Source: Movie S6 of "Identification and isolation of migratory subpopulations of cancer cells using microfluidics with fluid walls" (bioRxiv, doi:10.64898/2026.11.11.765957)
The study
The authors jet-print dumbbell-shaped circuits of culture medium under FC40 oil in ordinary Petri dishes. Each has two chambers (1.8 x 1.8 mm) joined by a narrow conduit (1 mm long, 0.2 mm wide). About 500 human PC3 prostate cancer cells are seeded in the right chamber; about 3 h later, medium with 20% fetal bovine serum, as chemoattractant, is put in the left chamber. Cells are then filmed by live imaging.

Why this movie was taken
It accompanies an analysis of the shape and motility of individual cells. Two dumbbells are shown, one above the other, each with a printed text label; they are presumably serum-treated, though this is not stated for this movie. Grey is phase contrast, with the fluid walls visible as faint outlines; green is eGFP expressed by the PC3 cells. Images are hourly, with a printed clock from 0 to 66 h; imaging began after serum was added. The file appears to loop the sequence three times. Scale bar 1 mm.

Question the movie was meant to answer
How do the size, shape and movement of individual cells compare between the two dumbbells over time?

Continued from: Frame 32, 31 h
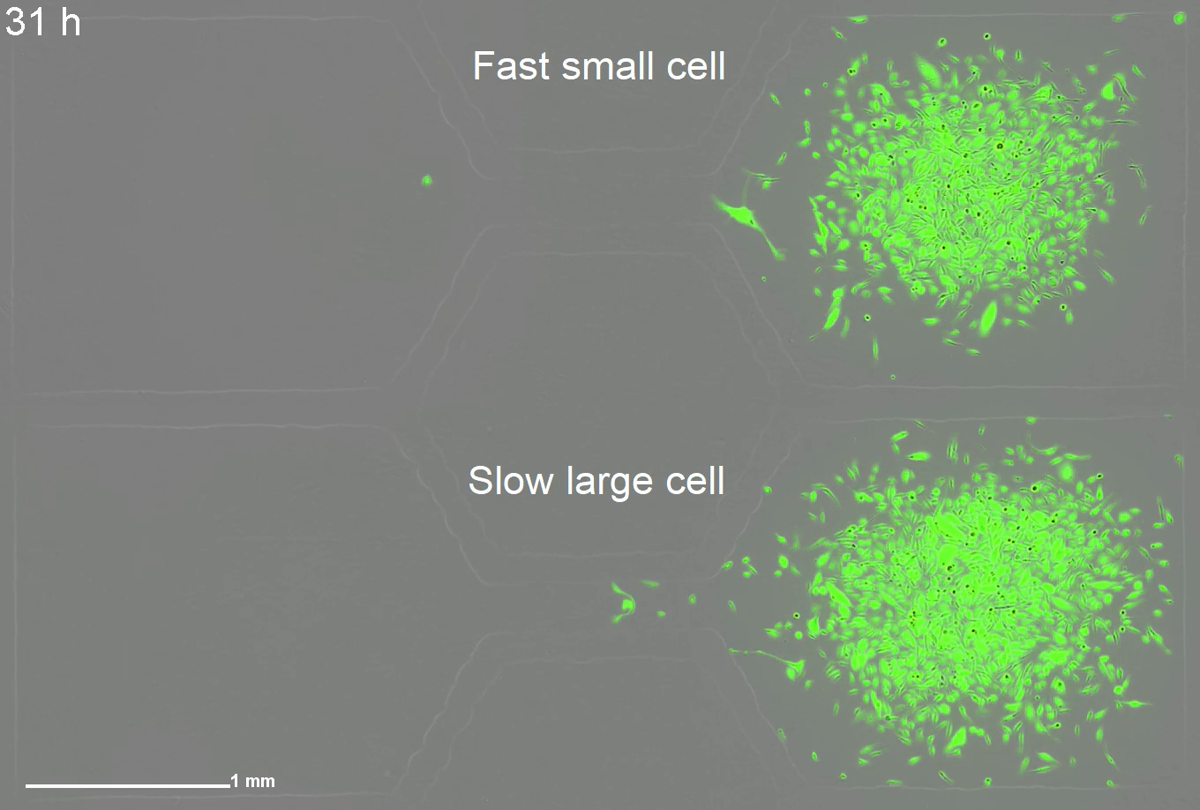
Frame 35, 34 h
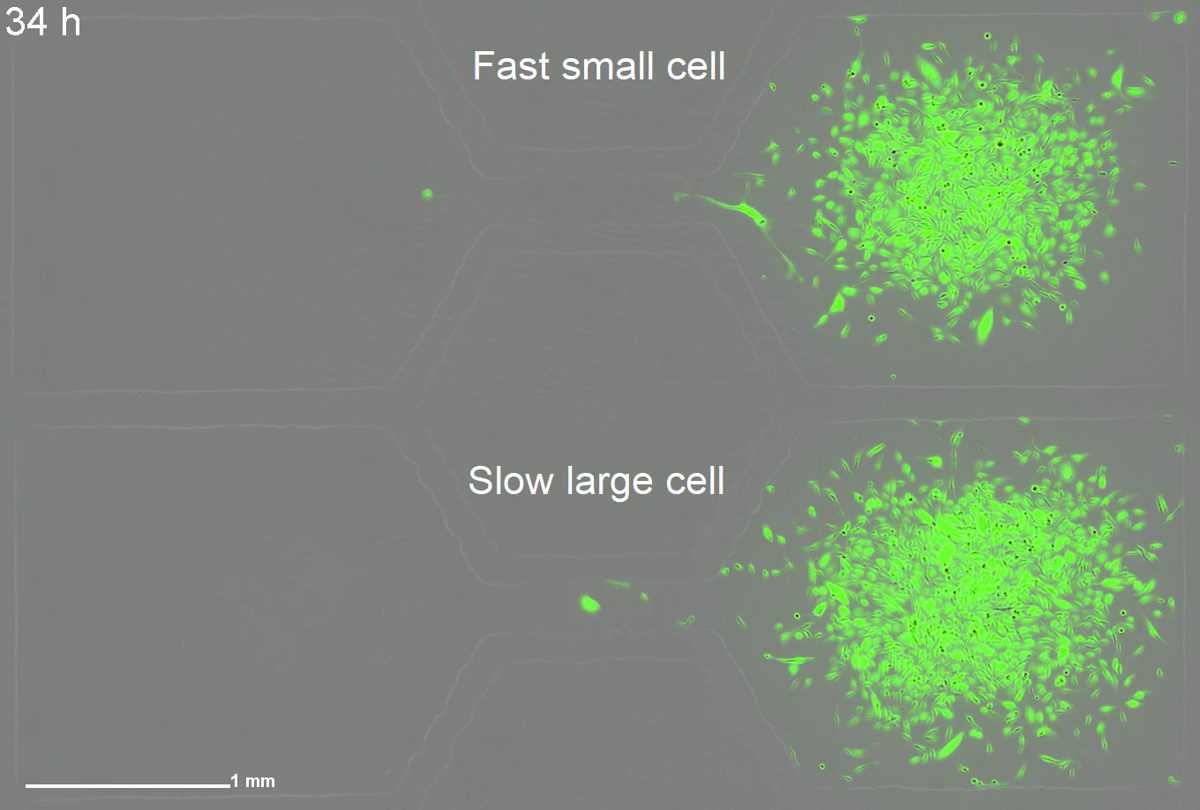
The small PC3 cell stays rounded and nearly parked in the far chamber for a fourth hourly frame. It drifts only about 0.02 mm per hour, sideways, and no daughters appear. That weakens my mitosis reading, since division normally takes an hour or two; delayed mitosis, weak adhesion or failing health are alternatives.

The "slow large" leader also loses its travelling shape. Its fork folds into a V, then a bean and finally a compact oval, while its hourly steps fall from about 0.07 to 0.04 mm. Retracting the protrusions probably removes its forward grip. It gathers as one body, favouring a single large cell over two touching ones. A slender follower gains about 0.16 mm and closes in, while the cell with the long process near the mouth pulls most of it back.

The giant cell stretches to roughly 0.7 mm, its front arm reaching about 0.2 mm further into the conduit and its rear arm lengthening too. Its body does not follow, so protrusion and body translocation remain uncoupled.

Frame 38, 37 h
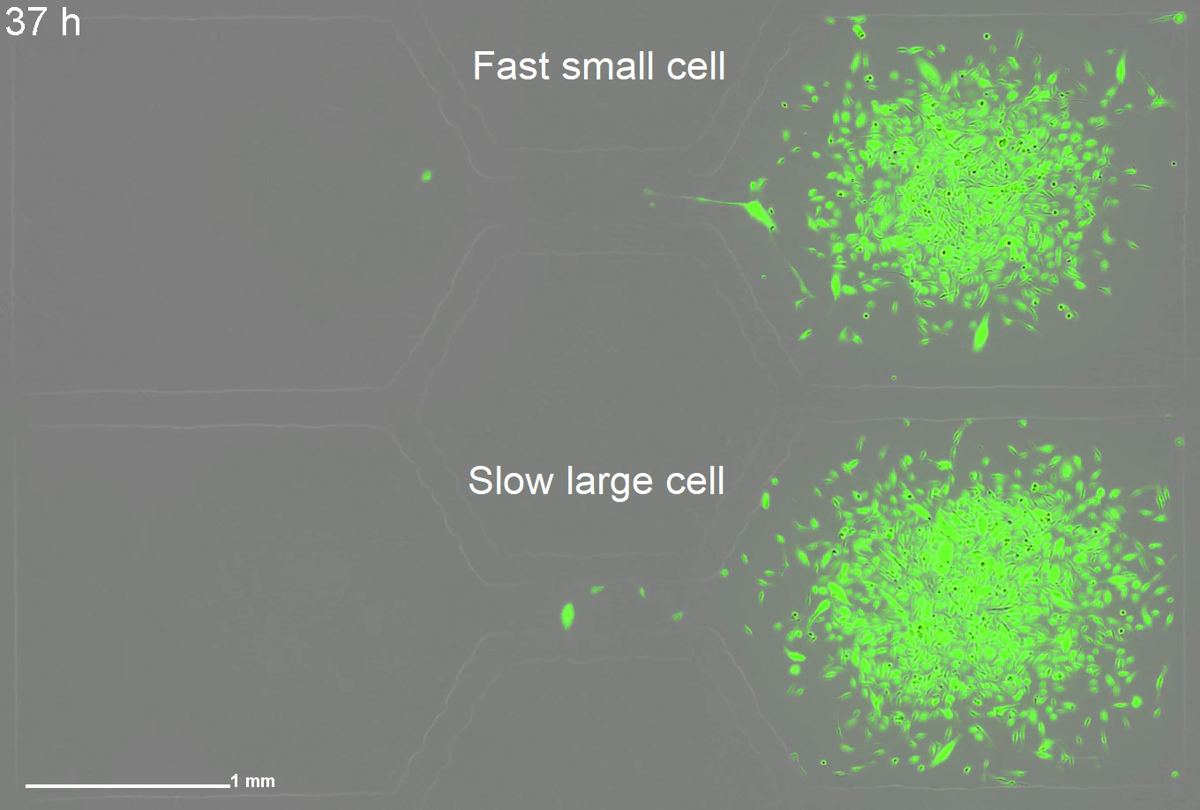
The giant cell's long rear arm draws out almost to nothing, yet the body gains no forward travel. Its far end becomes a separate-looking slender piece that moves about 0.1 mm away, but a faint thread still ties it to the giant at 37 h. The piece may be a neighbouring cell the giant had been touching, now trailing a tether, or a tail the giant has nearly shed; my 0.7 mm length may have included more than one cell. The giant's body thickens into a wedge and, if anything, shifts slightly back toward the colony, while its thin front arm reaches about 0.15 mm further. With the rear only thinned and not visibly released, this interval cannot tell whether rear adhesion is what holds it.

The "slow large" leader regains a spindle shape, but with its long axis across the conduit. It still creeps forward about 0.04 mm per hour, so elongation need not align with travel. Its slender follower gains about 0.1 mm.

The small cell in the far chamber drifts sideways at 0.03–0.04 mm per hour and looks slightly less round, perhaps regaining adhesion. It remains single, further weakening the mitosis reading.

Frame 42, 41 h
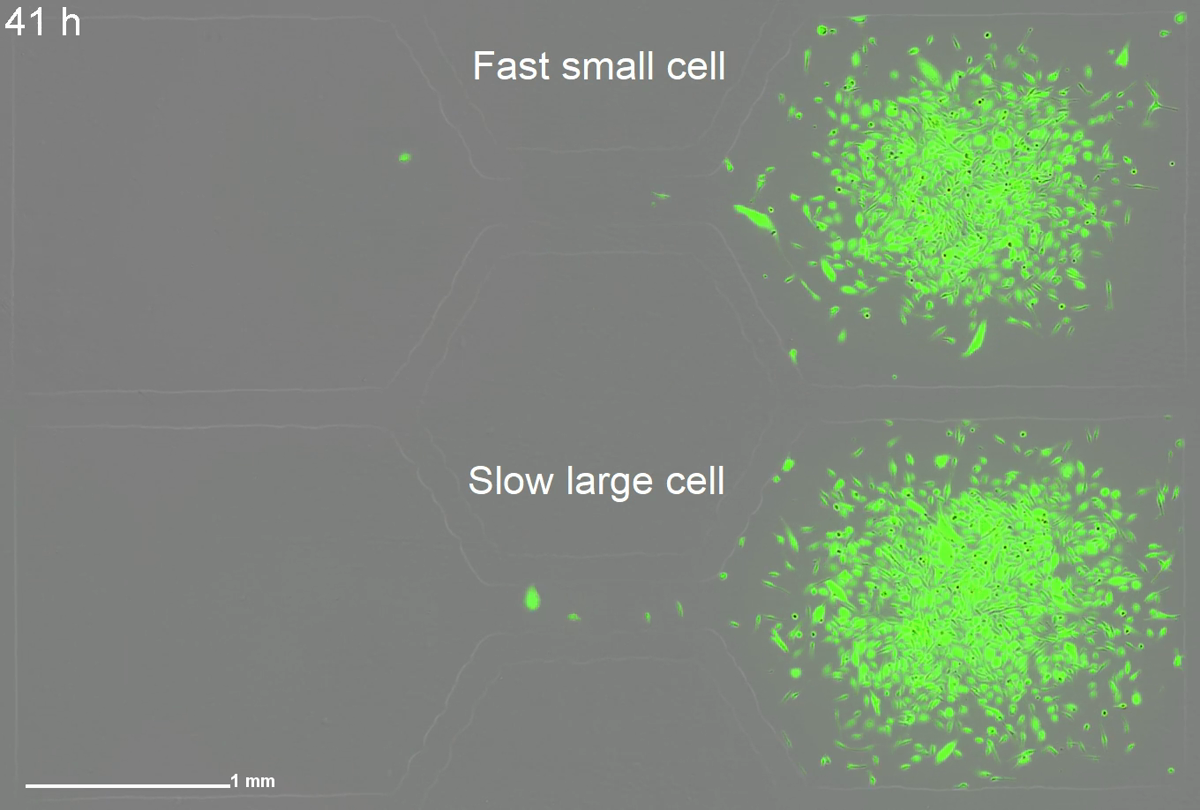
The giant cell loses its front arm without being drawn forward. The arm still reaches into the conduit at 40 h; by 41 h the giant is a blunt spindle at the mouth, its body nearly unmoved, while a small eGFP-positive piece remains where the arm tip lay. That is probably a separate small cell lying against the arm, or a severed tip, so the arm's reach, like the rear one's, may have been overestimated.

The labels no longer describe current speed. The "slow large" leader swings from oblique to crosswise and gains about 0.2 mm, its steps rising slightly to 0.06 mm per hour. The small cell moves only about 0.14 mm deeper into the far chamber, slightly slower than the leader, and remains single; this renewed forward drift makes mitosis less likely and some regained adhesion plausible.

The leader's follower also advances, mostly crosswise, but the two small cells behind make no forward progress, so neither size nor a shared cue dictates migration.

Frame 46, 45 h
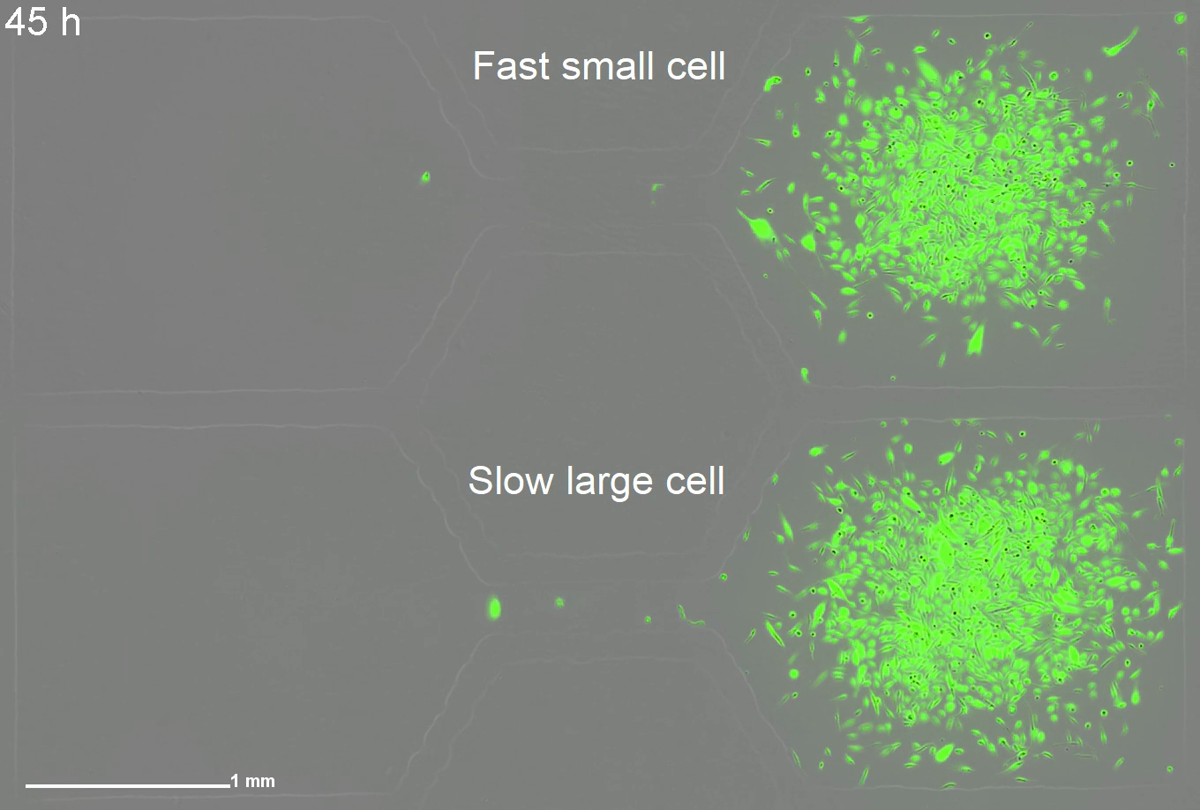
The two lead migrants now head in opposite directions while the "slow large" colony behind one of them slows sharply. Isolated cells at that colony's rim step only about 4 µm per hour by 43–45 h, against about 17 µm near 30 h; rim cells of the "fast small" colony still make about 12–15 µm. Spent medium or contact-driven arrest in the larger colony are guesses. The leader is not affected: it gains about 0.19 mm and nears the far end of its conduit, swinging from oblique to crosswise.

The small PC3 cell in the far chamber turns back toward the conduit after 41 h, moving about 0.14 mm at roughly 0.04–0.06 mm per hour while staying compact. It has regained enough adhesion to crawl, but it is not climbing steadily toward the serum source. The gradient may have flattened there, or the cell may simply be wandering.

The leader's follower shortens and rounds by 44 h, then stalls, while another small cell enters behind and meets a stationary one.

The giant cell sends out a thin front arm by 43 h, then shortens it as its body slips about 0.06 mm back toward the colony. Small cells creep up along the thread behind it and reach its rear by 45 h, probably guided by the thread. The small piece left in the conduit keeps changing shape, favouring a separate cell over a severed tip.

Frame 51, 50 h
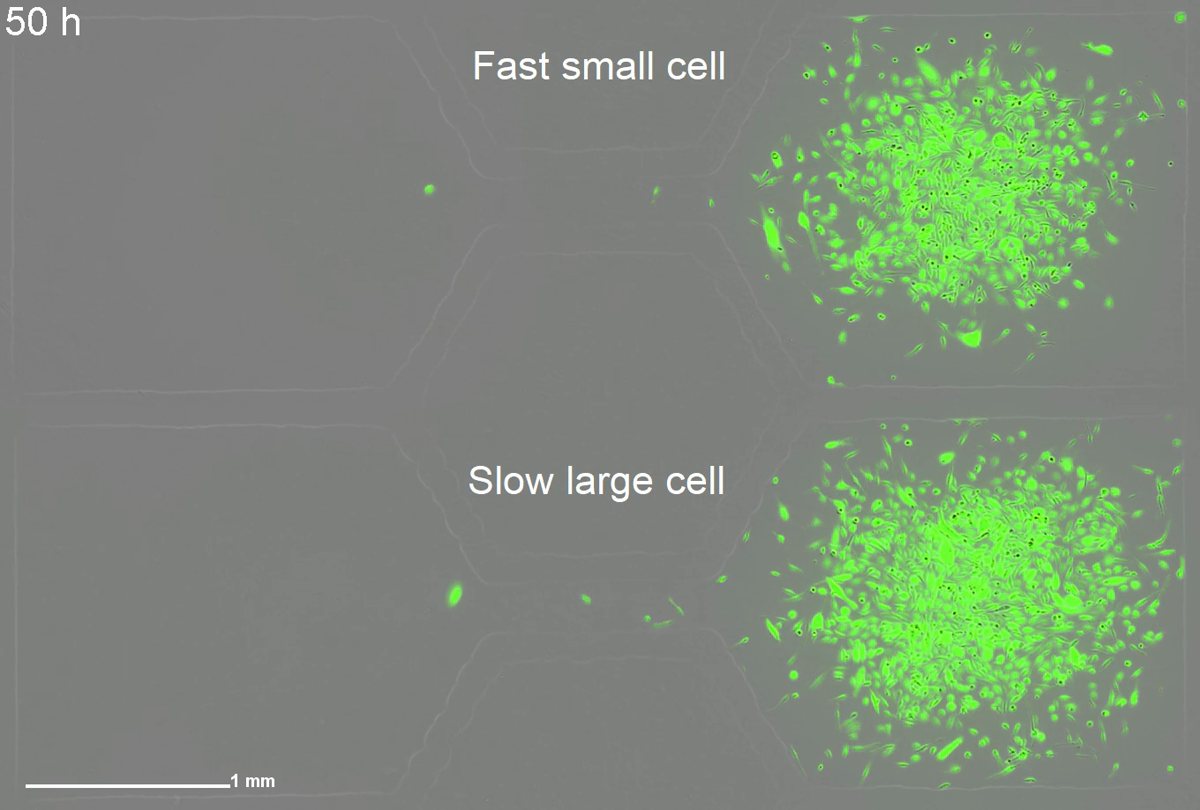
The "slow large" leader completes its crossing, leaving the conduit at about 46 h, and keeps crawling at 0.04–0.05 mm per hour as a compact oval held obliquely to its path. It took nearly 20 h to cross, against about 9 h for the small cell, which matches the labels. Unlike that cell, it has not slowed markedly on exit, so loss of confinement need not stall a migrant. Its pace stands out more now because its own colony stays nearly still and rim cells of the "fast small" colony are slowing too, to about 7–10 µm per hour.

The small cell now wanders: it drifts sideways until 48 h, then doubles back toward the conduit, travelling about 0.2 mm for a net 0.06 mm. The leader's follower also reverses, retreating about 0.13 mm toward its colony. Opposite headings within one conduit argue against a strong cue steering every cell, probably through a flattened gradient or differing responsiveness.

The giant cell's front arm dwindles to a thin spike while its body lines up along the colony edge and slips about 0.06 mm backward. A small cell that had come from beside the colony, already separate at 45 h, passes the arm's tip at 47 h and goes on to the conduit mouth, so it was a passer-by and not a hidden part of the arm.

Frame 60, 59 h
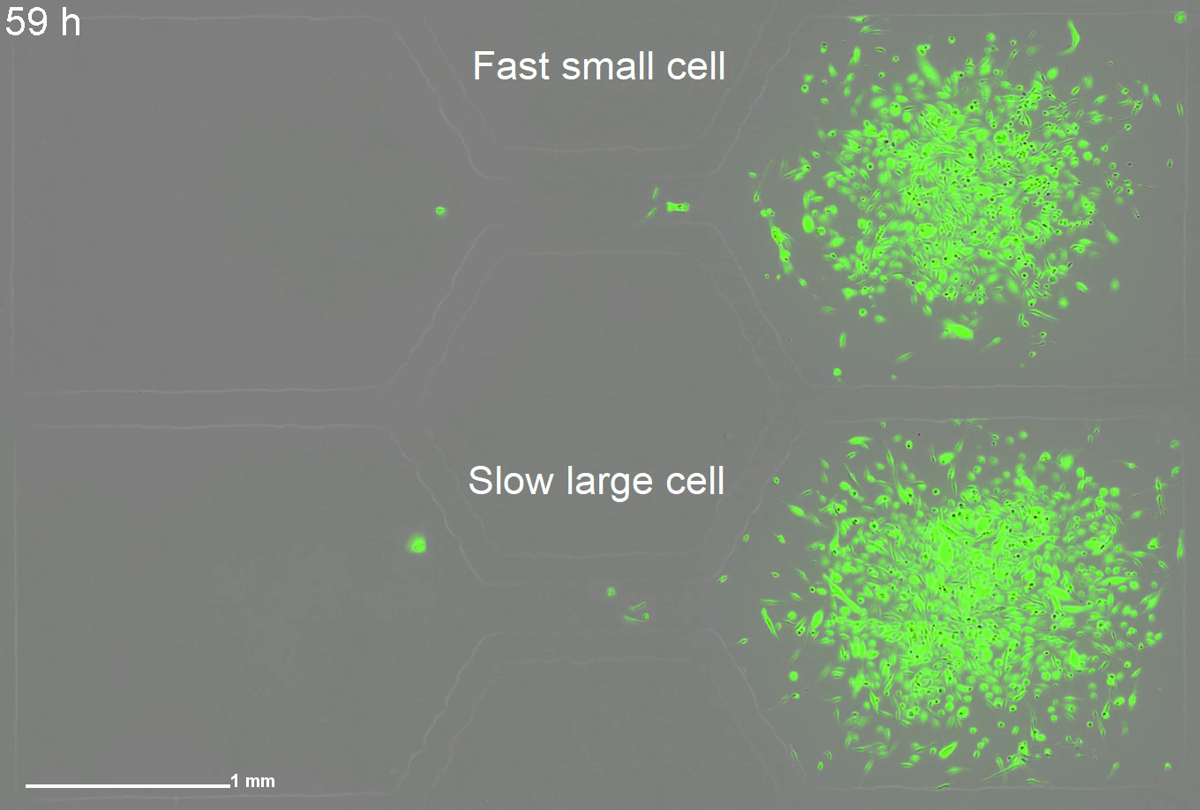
Most of the population has now almost stopped, which makes the few movers exceptional. Isolated rim cells of both colonies step only about 2–4 µm per hour after 52 h. Exhausted or acidified medium around the colonies is a plausible cause, but nothing here reports it.

A second migrant nevertheless leaves the "fast small" colony. A stout cell works free beside the giant's front end by 54 h and crawls about 0.4 mm at 0.07–0.09 mm per hour, lying nearly 0.2 mm inside the conduit at 59 h. Two dark centres travel together within it, so it is probably a binucleate cell or two adherent daughters. Although more than twice the small cell's footprint, it now moves more directly. The small cell from the mouth also advances, about 0.3 mm, touching and then passing a stationary one.

The original small cell stays compact and zigzags, netting about 0.12 mm, mostly sideways. The "slow large" leader holds roughly 0.035 mm per hour, but rounds up and veers sideways, so its path may no longer follow serum. Its follower keeps retreating toward the small cells behind.

The giant thins along the colony edge, then shortens into a lumpy shape about 0.1 mm away, with small neighbours pressed against it. It still converts shape change into little travel.

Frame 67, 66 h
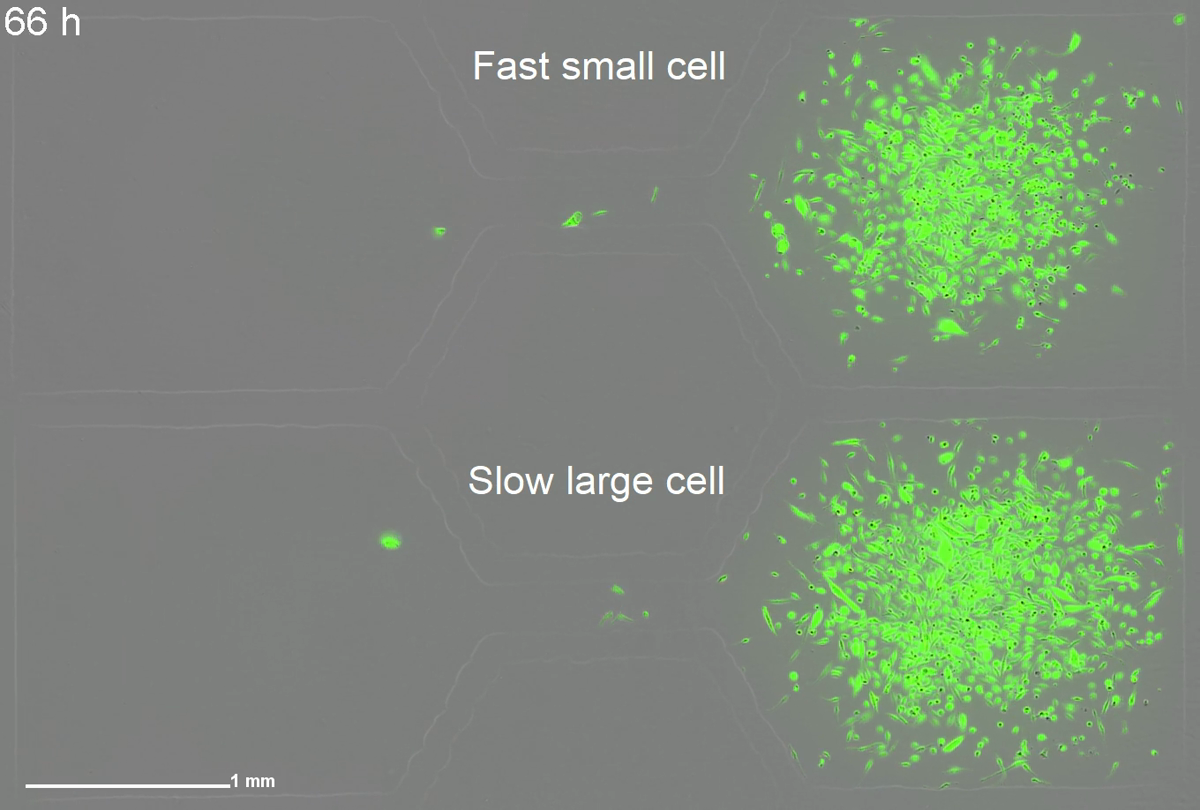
The stout cell is now the most directed migrant, crawling another 0.5 mm down the conduit at a steady 0.07–0.08 mm per hour. It meets the small cells at about 60–62 h, and one emerges behind it, about 0.25 mm further on, while the other stays put. Contact therefore does not stop it, and neighbours sharing the same channel respond differently.

The original small cell briefly repolarises, but the wrong way for serum attraction. It stretches out a long process at 62–63 h and steps 0.09–0.1 mm per hour, its fastest since leaving the conduit, mostly sideways and partly back toward it, then rounds and turns again. It can still make a front, but does not hold one. The "slow large" leader gains about 0.13 mm by 64 h and then turns sideways at 0.02–0.03 mm per hour. It nonetheless ends about 0.24 mm deeper than the small cell, having left its conduit some 21 h later. Early speed favoured the small cell, and persistence the large one; two cells cannot establish a size rule. The leader's former followers barely advance.

Behind them, the "fast small" colony deteriorates: gaps widen on its far side, cells shrink into dark-centred beads, and dark bodies without eGFP lie among them, probably dying or detached cells. The giant rounds into two adjoining lobes, so it may now be, or always have included, two touching cells.

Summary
PC3 cells crawl by coupling actin-rich protrusion to integrin adhesion and rear retraction; serum can stimulate and orient this machinery. Here the cells dispersed from two dense colonies in all directions from the first hours, which fits crowding-driven spreading or an attractant gradient made by the colony itself, as melanoma cells do with LPA (PMC5578429). Most stayed in the seeding chamber throughout. In the "fast small" dumbbell, one small cell, on the move since 0 h, entered the conduit at about 16 h and left at about 25 h. It then rounded by 31 h and later wandered without stable polarity, never visibly dividing. A giant cell beside that conduit repeatedly remodelled its arms while creeping only about 0.4 mm forward by 29 h and then slipping back. In the other dumbbell, where two cells at the colony front clearly divided at 20–24 h, a large cell entered at about 26–27 h, left at about 46 h and continued slowly, turning sideways at the end. The colonies themselves nearly stopped: typical hourly steps of isolated rim cells fell from about 17 µm near 30 h to about 3 µm, by 43–48 h in the "slow large" dumbbell and by 52 h in the other. Against that arrest, a stout, probably binucleate cell still set off into the "fast small" conduit after 54 h. Directed crossings fit serum attraction, but the reversals, the channel geometry and the absence of a visible gradient or no-serum control leave chemotaxis unproven.

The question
Partly answered. The labelled migrants differ clearly in size: the large cell's eGFP footprint is about three to four times the small cell's (roughly 7,700 against 2,300 µm², values that include some blur). They also differ in early speed: the small cell moved up to 0.2 mm per hour and crossed in about 9 h (16–25 h), while the large cell usually moved 0.03–0.09 mm per hour and took nearly 20 h (26–46 h). The small cell went from spindle to sphere; the large one went from forked (31 h) to compact oval (34 h onward). The ranking did not last: by 41 h their speeds were similar, and by 66 h the more persistent large cell lay deeper in its far chamber. The giant, at under 0.02 mm per hour, supports slow large cells, but slow small cells and the steady stout cell contradict a simple rule. One tracked leader per class cannot establish a correlation.

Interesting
1. The giant cell changed shape with little travel (18–41 h). Strong adhesion or poor rear release, perhaps with polyploidy, could explain this; its rear arm thinned to a lasting thread and was not cleanly released. I am confident of the poor coupling, less so of arm lengths, because neighbours overlapped. Nuclear and paxillin labels with traction-force imaging would test it.

2. The small migrant rounded some hours after leaving the conduit and showed no division in 66 h, although others divided within the same time. A link between migrating and not dividing, isolation or damage might be responsible. The pause is clear; its cause is a guess. A FUCCI cell-cycle reporter, a viability dye and a labelled serum component would separate these, and widening the channel would test confinement.

3. Both colonies nearly stopped moving, the larger one about 5–10 h earlier, while a few migrants kept going. By 66 h the "fast small" colony was also beading and shedding dark, non-fluorescent bodies. Depletion or acidification of the small volume is my guess, with migrants perhaps spared by fresher medium away from the crowd; contact-driven arrest is an alternative. The slowdown was measured; its cause and the deaths were not. A pH or glucose probe, caspase and phospho-histone H3 labels, different seeding densities and medium replacement would test this.

